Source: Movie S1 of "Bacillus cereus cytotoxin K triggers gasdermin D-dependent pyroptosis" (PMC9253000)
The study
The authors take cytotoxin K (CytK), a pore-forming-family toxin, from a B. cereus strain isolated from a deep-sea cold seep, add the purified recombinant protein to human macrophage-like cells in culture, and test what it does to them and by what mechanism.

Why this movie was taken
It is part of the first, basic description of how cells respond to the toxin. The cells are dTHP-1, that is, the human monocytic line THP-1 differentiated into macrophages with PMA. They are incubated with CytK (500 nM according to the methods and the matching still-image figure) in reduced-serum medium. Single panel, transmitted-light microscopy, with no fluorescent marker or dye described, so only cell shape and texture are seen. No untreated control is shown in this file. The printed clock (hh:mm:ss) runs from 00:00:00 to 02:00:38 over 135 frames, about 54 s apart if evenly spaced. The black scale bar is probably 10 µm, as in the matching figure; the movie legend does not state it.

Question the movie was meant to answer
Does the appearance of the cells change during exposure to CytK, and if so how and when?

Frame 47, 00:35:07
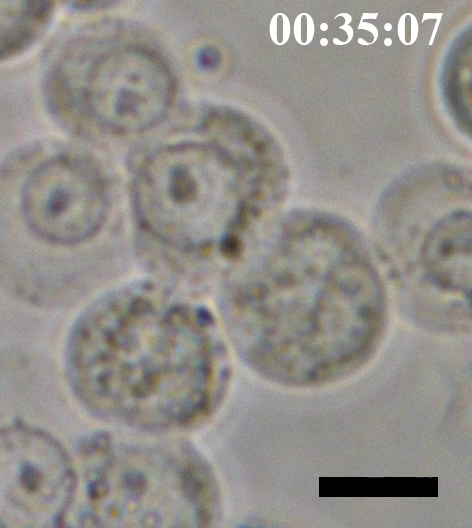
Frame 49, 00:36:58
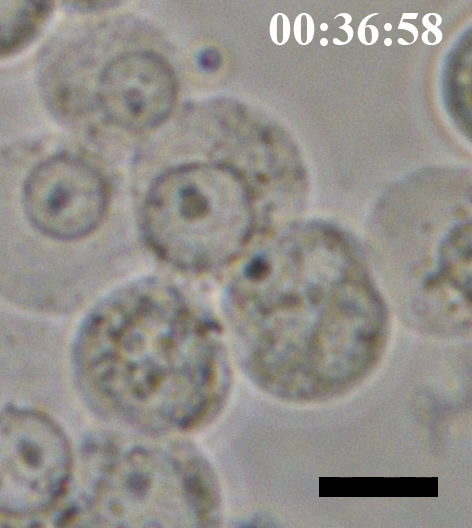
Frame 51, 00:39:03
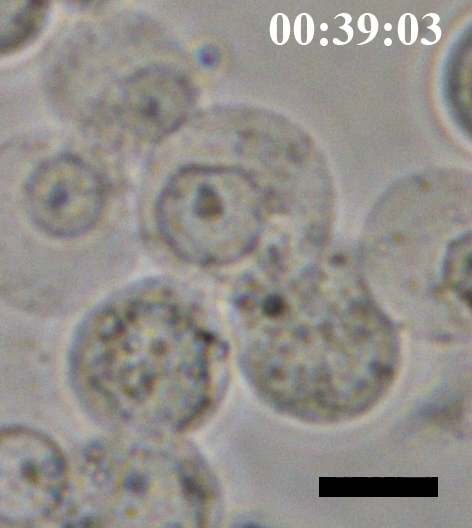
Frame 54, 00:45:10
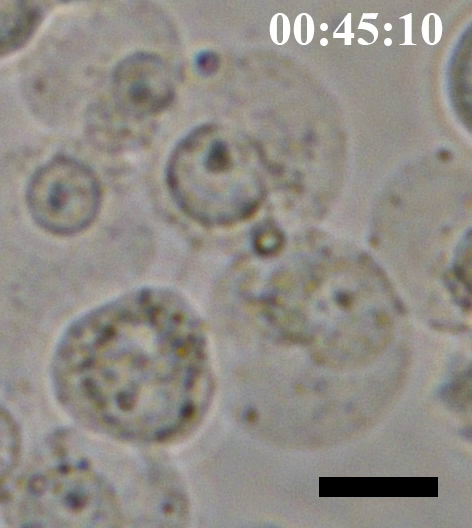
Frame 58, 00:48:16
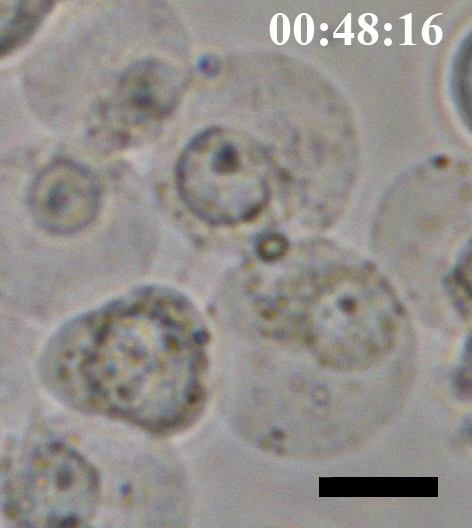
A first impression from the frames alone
A dark round body appears to pass from the dying central cell into its still-dense neighbour, then returns to the gap when that neighbour fails. Seen: the body sits at the lower margin of the central cell from the first minutes. As the central cell balloons (35:07 to 36:58) it moves into the outline of the granular neighbour. By 39:03 it lies about 6 µm (assuming a 10 µm bar) from its earlier place, among loosened granules. After the neighbour balloons (by 45:10) it is back in the gap between the cells and stays near there to the end. Inference: a living neighbour may have pulled in or started to engulf material from a swelling cell and then lost hold as its own cortex failed. The place it enters is also where the neighbour first loses its dark rim, so uptake or handling of toxin-damaged material could be linked to that failure. Simple overlap in projection, or passive dragging by the bulging central cell, is equally possible. The notes do not follow this body.

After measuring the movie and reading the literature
Dark speck crosses between two swelling toxin-treated macrophages
In one event in one movie, a 2-micrometre dark speck at the contact of two swelling toxin-treated macrophages lies over or in the neighbour's outline for about three minutes and a speck then appears in the gap; the cells' own motion accounts for much of this, and the movie cannot show whether the neighbour took it up.

First, the limits. This is one body at one contact in one movie, with no control. The tests that would decide uptake, namely depth, membrane labels and an actin or phagosome marker, cannot be run. Automatic tracking also fails just as the body leaves.

What is seen. A dark body about 2 µm wide sits at the contact between two toxin-treated macrophages. It tracks well until 33 min, then crosses from 0.75 µm outside the neighbour's fitted outline at 35:07 to about 2 µm inside at 37:54-39:03, while a nucleus elsewhere stays put. The crossing passes a forward-backward check at all four steps.

The reported 6 µm shrinks to about 2.7 µm once the neighbour's own motion is removed. Sixty-three patches in the neighbour move a median of 12 px sideways and 51 px down; the body moves 43 and 61. So most of the downward travel is shared. The sideways part is not: it lies outside the neighbour's interquartile range and exceeds the central nucleus (26 px). That counts against simple carriage by either cell. Local squeezing between a ballooning cell and a reshaping one could supply it, but local flow at the contact is not well measured.

Inside, above or in a dent cannot be told apart. The neighbour had no measurable halo on the contact side even before entry. The body stays dark during overlap, which weakly disfavours climbing over the top but fits a dent or uptake.

The exit is less simple than described. At 41:03 a bright-centred ring lies at the neighbour's left edge, and after a four-minute gap it is in the notch. At matched focus the ring differs from the dark body. A change of height is likely, because the body also looked yellow-centred at another focus, but a second object is not excluded.

The link to the neighbour's failure is untested and weak. The top rim fades over a wide arc lying under the central balloon, the neighbour moved before entry, and by eye three other cells ballooned with no body seen entering.

The paper reports rounding and lysis only; Fig. 1A skips the clear overlap. The nearest opened paper besides it shows THP-1 swelling under another B. cereus toxin, without transfer. Searches found no matching event.

I hold mechanical displacement with overlap at about 60%, uptake and loss at about 12%, two objects at about 12%. All mechanisms are inferred. What remains new is one trajectory, so I score it low.

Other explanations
(1) Uptake or partial engulfment, then loss when the neighbour fails, about 12%. For: 2.7 µm of net motion not shared by either cell; exit close in time to the neighbour's ballooning. Against: no cup or surrounding rim resolved; most of the downward motion is shared. Not tested: depth, actin, phagosome marker, cytochalasin.

(2) Two different objects, about 12%. For: dark-to-bright change at matched focus, lost track at f51-53, 4-min gap. Against: similar size, no second dark body seen afterwards, f52 shows a form part dark, part yellow.

(3) A body attached to the neighbour's surface all along, about 8%. For: it lies at the shared contact from frame 1. Against: 2.7 µm relative slip, and 0.6-0.75 µm outside the fitted outline in f45-47.

(4) Uptake causes the neighbour's loss of rim, under 5% (a subset of 1). Top rim contrast falls over a wide arc (-110 to -50 degrees: f46 39, 52, 56; f51 26, 29, 21). For: the fall is close in time and side to the entry. Against: the central balloon overlies that arc, and the neighbour was moving before entry. By eye 3 other cells in the frame (top-left, left, right) had ballooned by 37:54 with no comparable body seen entering, so entry is not needed. The body's own sector could not be measured.

Remainder (about 8%): other causes.

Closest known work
Nearest opened: PMC9253000 (same movie, rounding and lysis) and PMC10923922 (searched passages: cereolysin O of B. cereus, THP-1 swelling and blebbing in time-lapse stills). Same: swelling toxin-treated THP-1 cells. Different: neither follows a body between cells. What is left as new is only the trajectory of one body.
Also opened, searched passages: PMC12841904 (large vesicles from pyroptotic THP-1/U937, a possible origin of a 2 µm body); PMC11695261 (pyroptotic corpses engage incoming dendritic cells by F-actin and CLEC9A; different phagocyte). PMC7034064 opened, no match for the words searched.
Abstract openings only: PMC6396166 (macrophages engulf primary necrotic as well as apoptotic thymocytes); PMC8293990 (osmotic swelling and blebbing in pyroptosis). No paper was found describing a toxin-treated macrophage taking up and then losing a neighbour's material; the search covered titles and abstracts only.

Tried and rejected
Stage drift: rejected. Rigid riding on the central nucleus: rejected. Rigid riding on the neighbour: rejected, 2.7 µm slip. My first draft labelled the passage a projection artefact; the patch test shows real relative motion, so I withdrew that label. Automatic tracking through f52-54 failed. Circle fit for f52-54 not used (residual 2.3-6.2 px). Rim contrast at the entry sector unusable. Single NCC patches at the contact jumped, so the forward-backward test replaced them; a few patches on the upper rim still give outlying values such as (-16,73) and (33,73) in a check, so local flow at the contact itself is not well measured.

